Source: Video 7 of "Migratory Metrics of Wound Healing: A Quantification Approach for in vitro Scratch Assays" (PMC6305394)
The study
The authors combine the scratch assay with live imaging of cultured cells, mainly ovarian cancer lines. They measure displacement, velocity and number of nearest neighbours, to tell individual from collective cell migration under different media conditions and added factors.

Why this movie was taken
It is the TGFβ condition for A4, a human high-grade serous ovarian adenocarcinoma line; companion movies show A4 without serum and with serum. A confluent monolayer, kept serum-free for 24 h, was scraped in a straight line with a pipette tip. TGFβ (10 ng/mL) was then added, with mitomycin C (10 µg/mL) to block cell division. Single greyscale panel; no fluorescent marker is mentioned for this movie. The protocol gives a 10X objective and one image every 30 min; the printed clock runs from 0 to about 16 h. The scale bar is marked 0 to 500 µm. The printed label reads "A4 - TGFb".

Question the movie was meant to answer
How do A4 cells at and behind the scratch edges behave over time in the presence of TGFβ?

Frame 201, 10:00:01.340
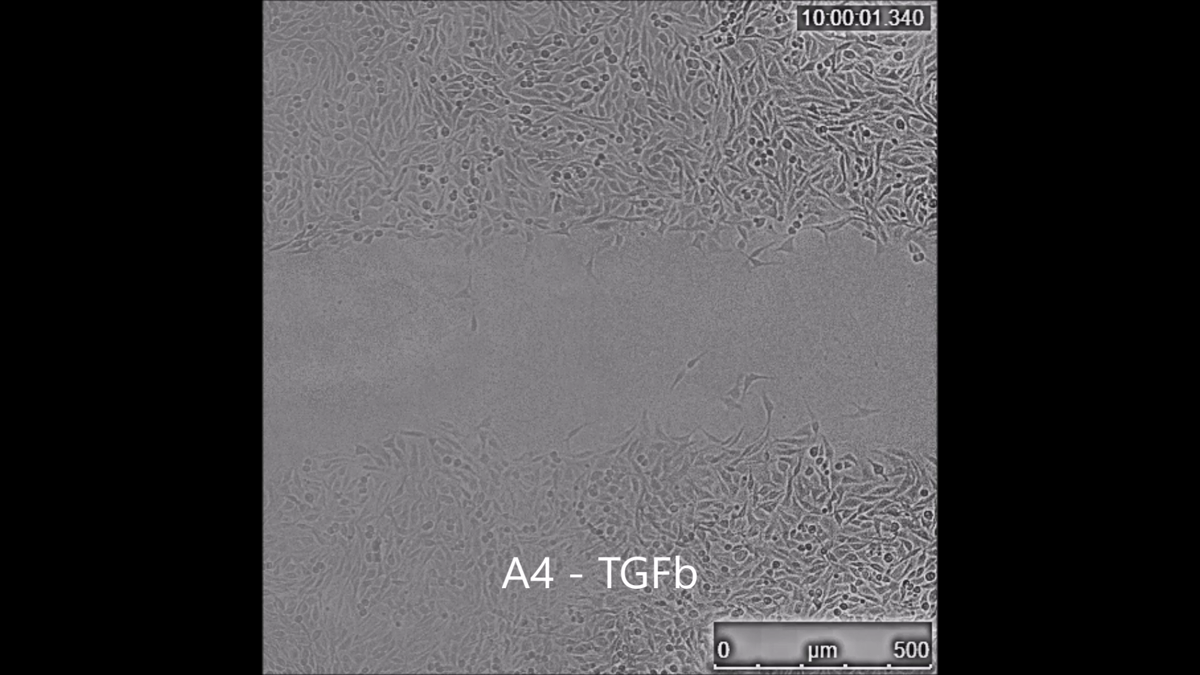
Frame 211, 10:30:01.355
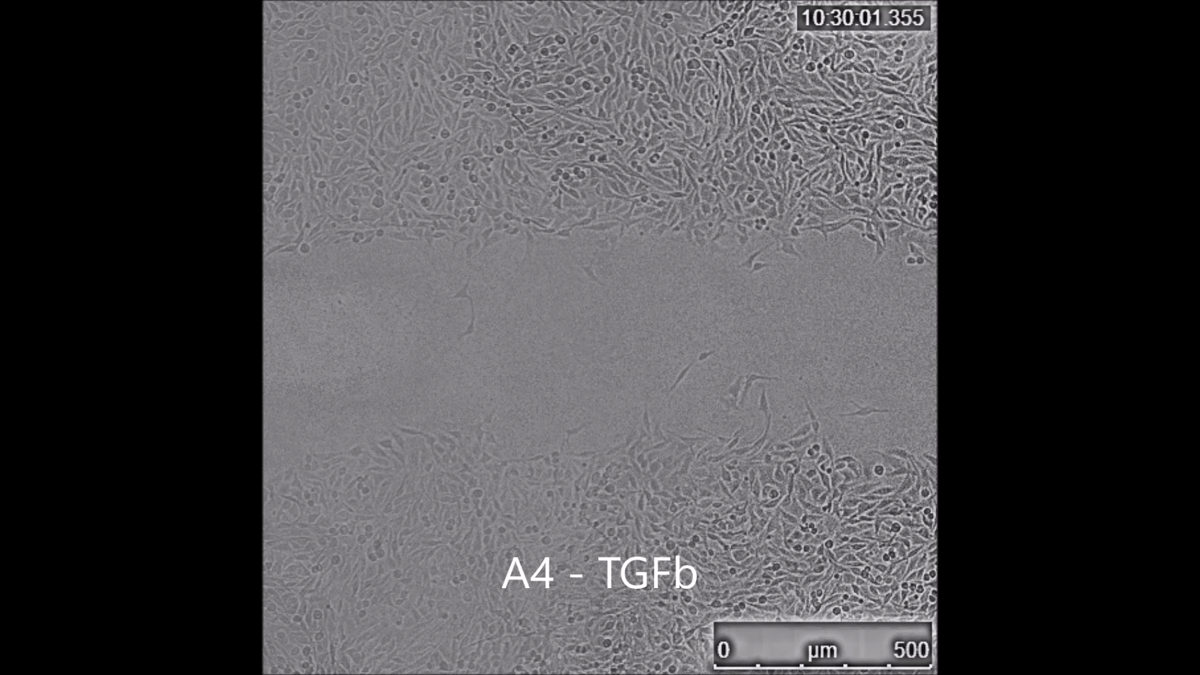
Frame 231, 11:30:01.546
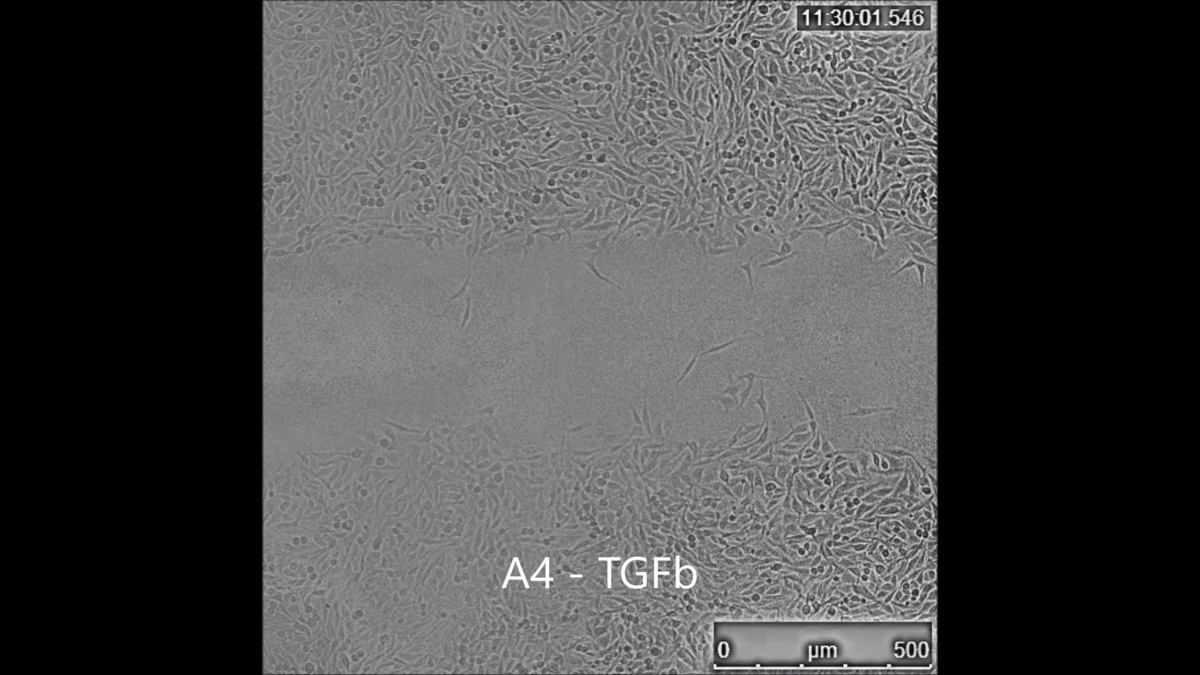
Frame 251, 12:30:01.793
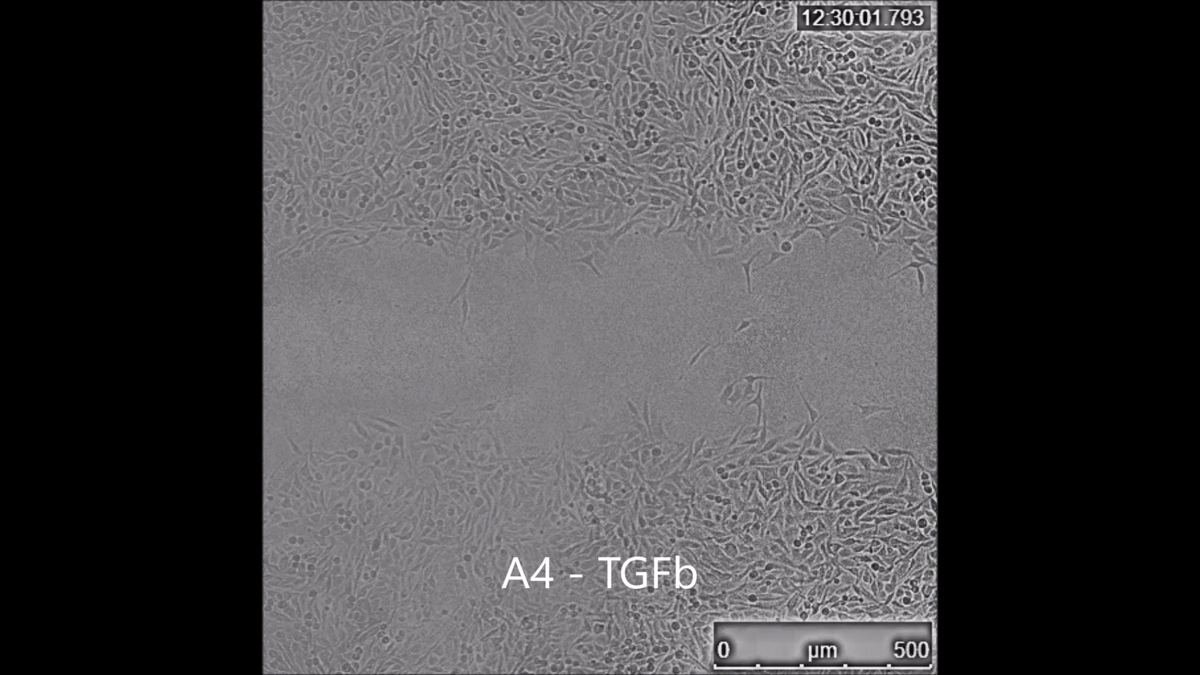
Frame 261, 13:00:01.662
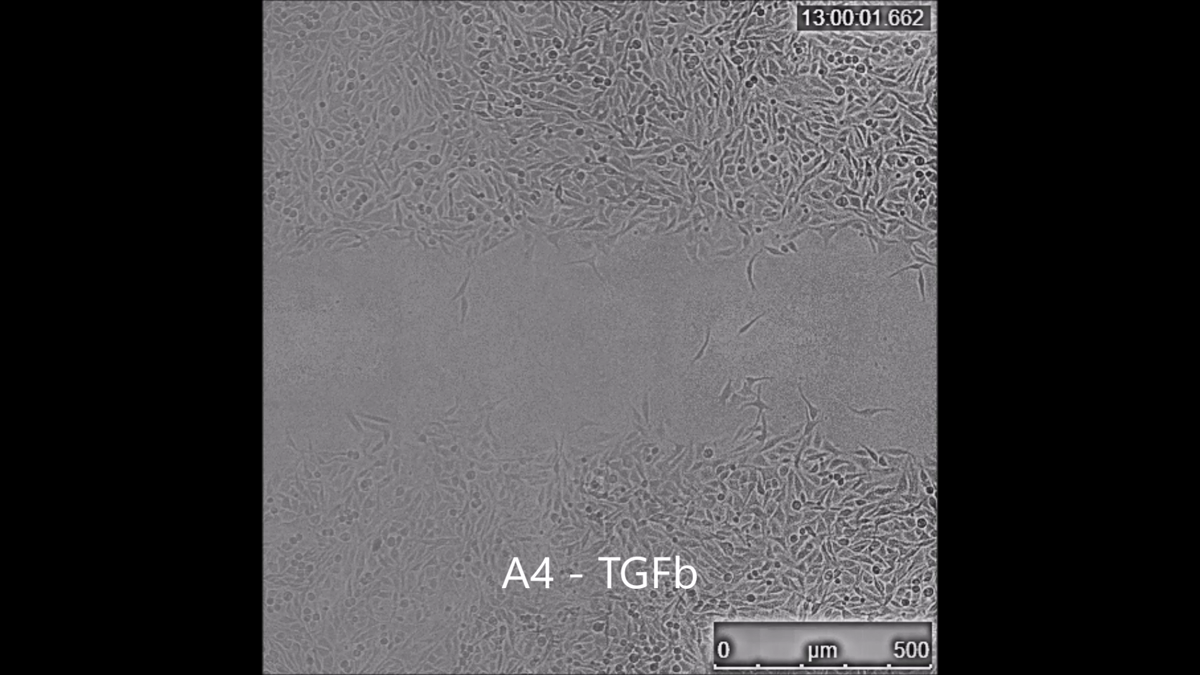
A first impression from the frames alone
Division at the border may be a route out of the sheet: newly divided cells become free migrants. In one family, a border cell is round at 12:00-12:30 and a tight pair at 13:00. Two closely apposed cells at that site spread and part by 14:30-15:00. One becomes the free spindle that makes one of the longest late steps, and the other becomes the branched cell. In a second family, a cell below the margin rounds at 9:30-10:00, is a pair at 10:30, has spread into two angular cells by 11:00, and is followed by a long outward spindle there until 16:00. The lower leader also left from a rounded state at about 6:00-6:30, although no pair was seen. Mitotic rounding is known to dismantle many substrate adhesions and remodel junctions. My inference is that a border cell re-spreading next to open space can rebuild polarity outward without having to break mature contacts. If so, residual division would set the number of escapees as well as adding cells. The 30-minute sampling makes lineage likely but not certain.

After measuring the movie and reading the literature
Some dividing edge cells release one daughter
At the edge of one wounded cancer-cell sheet given TGFβ and a division blocker, about 3 of 14 dividing edge cells sent one daughter out into the gap, but the other 11 sent none and most free cells had no division that could be traced.

The decisive tests cannot be run on these movies: a complete division block, a nuclear label, and a matched set of equally exposed cells that do not divide. What follows is therefore a description with counts, not a cause.

A4 cells bordering the scratch go on dividing although mitomycin C was added, and on the upper margin about 3 of 14 first-row divisions sent one daughter into the gap. Both families named by the first reader are real divisions. The movie holds 33 true time points with negligible drift. In family 2 an outermost cell is a sphere at 9.5 h, a pair at 10.5 and two spread cells at 11.0; one body moves about 149 µm outward, still trailing a thin process at 16 h, while its sister stays near the margin. In family 1 a sphere at 12.0-12.5 h becomes a pair at 13.0, and one daughter becomes a free spindle with a late step of about 54 µm.

Two of the reader's details fail. The branched cell was already separate before the family 1 division, and the true sister stays at the margin. The lower leader is not mitotic: its compact form at 5.5 h looks like a body pulled forward into its own protrusion.

Most evidence limits the wider claim. Eleven of the 14 divisions released nobody, among them equally exposed pairs such as (702,234). Of about 15 free cells, four trace to a recent division and a fifth uncertainly; about ten show none. Because border division is frequent, 10-19% of the row would be recent daughters anyway, assuming 45-65 cells. The secure upper count, 3 of 9, has P = 0.05-0.24; adding the uncertain case gives 0.008-0.075, and both margins 0.012-0.143. In all three upper families the mother already projected before rounding, so position is confounded with division. I infer that division mostly hands an existing outer place to one daughter.

In Video 1, without TGFβ, border divisions also occur, daughters mostly stay with the sheet, and a lone cell left without dividing. Videos 4 and 8 cannot test the point.

The paper describes single-cell intrusion but not its origin, plots A4-TGFβ as one point in Fig. S3, and deletes tracks broken by proliferation. The nearest paper opened already shows a dividing surface cell releasing one daughter and keeping the other, with dissemination unaffected when division is blocked. Only the setting is new. That residual division sets the number of escapees is not supported; a modest contribution is possible.

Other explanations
(1) Division actively raises the chance of escape by dismantling contacts (the reader's idea). For: recent daughters are 3 of 9 (4 of 9 with the doubtful case) upper escapees against 10-19% expected. Against: P = 0.05-0.24 for the secure cases; 11 of 14 divisions released nobody; position is confounded; in the nearest paper opened, blocking division did not reduce dissemination (PMC5051642). About 20%. 
(2) Coincidence: divisions are common (about one per hour on the upper margin), so some escapees must be recent daughters. For: the same P values do not exclude it. About 20%. 
(3) The round cells are not mitotic. Excluded for families 1 and 2, where a haloed sphere becomes two similar spread cells; it is the right reading for the 5.5 h lower leader and possible for the 1.0-1.5 h upper leader. 
(4) Identity swaps between 30-min frames. Explains the reader's branched sister; possible for (290,410); unlikely for family 2, whose pair faces empty gap.

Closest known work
PMC5051642 (opened), nearest: in Twist1-positive mammary organoids, surface cells round, retract protrusions and divide 'such that one cell was released from the epithelium and the other remained attached' (n=6), and aphidicolin did not significantly reduce dissemination. Same: one daughter out, one kept. Differs: 3D organoids with induced Twist1. Left as new here: only the setting, a 2D ovarian cancer scratch with TGFβ and nominal mitomycin. 
PMC7614879 (opened): oncogenic Ras speeds respreading after mitosis, makes sister respreading unequal and severs retraction fibres; a possible mechanism, with no wound edge or escape. 
PMC10104879 (abstract only): mitotic cells lower matrix adhesion but strengthen adhesion to neighbours, against simple junction loss. 
PMC7539203 (abstract only): EMT strengthens mitotic rounding. 
PMC6131553 (abstract only): division and collective migration in unwounded keratinocyte sheets.

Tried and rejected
Automatic gap mask and round-cell detector: the first thresholds found nothing. The second found 11 of 12 known rounding events but also many spindles, and the gap mask failed on the faint lower left. The forward count was therefore limited to the upper margin and sorted by eye; 14 is approximate. First-row cell number could not be counted reliably, so 45-65 is an assumption. Rejected: the branched cell as family 1's sister; mitotic rounding of the lower leader at 6:00-6:30; my own first count of 4 of 14, which mixed an event outside the counting window.

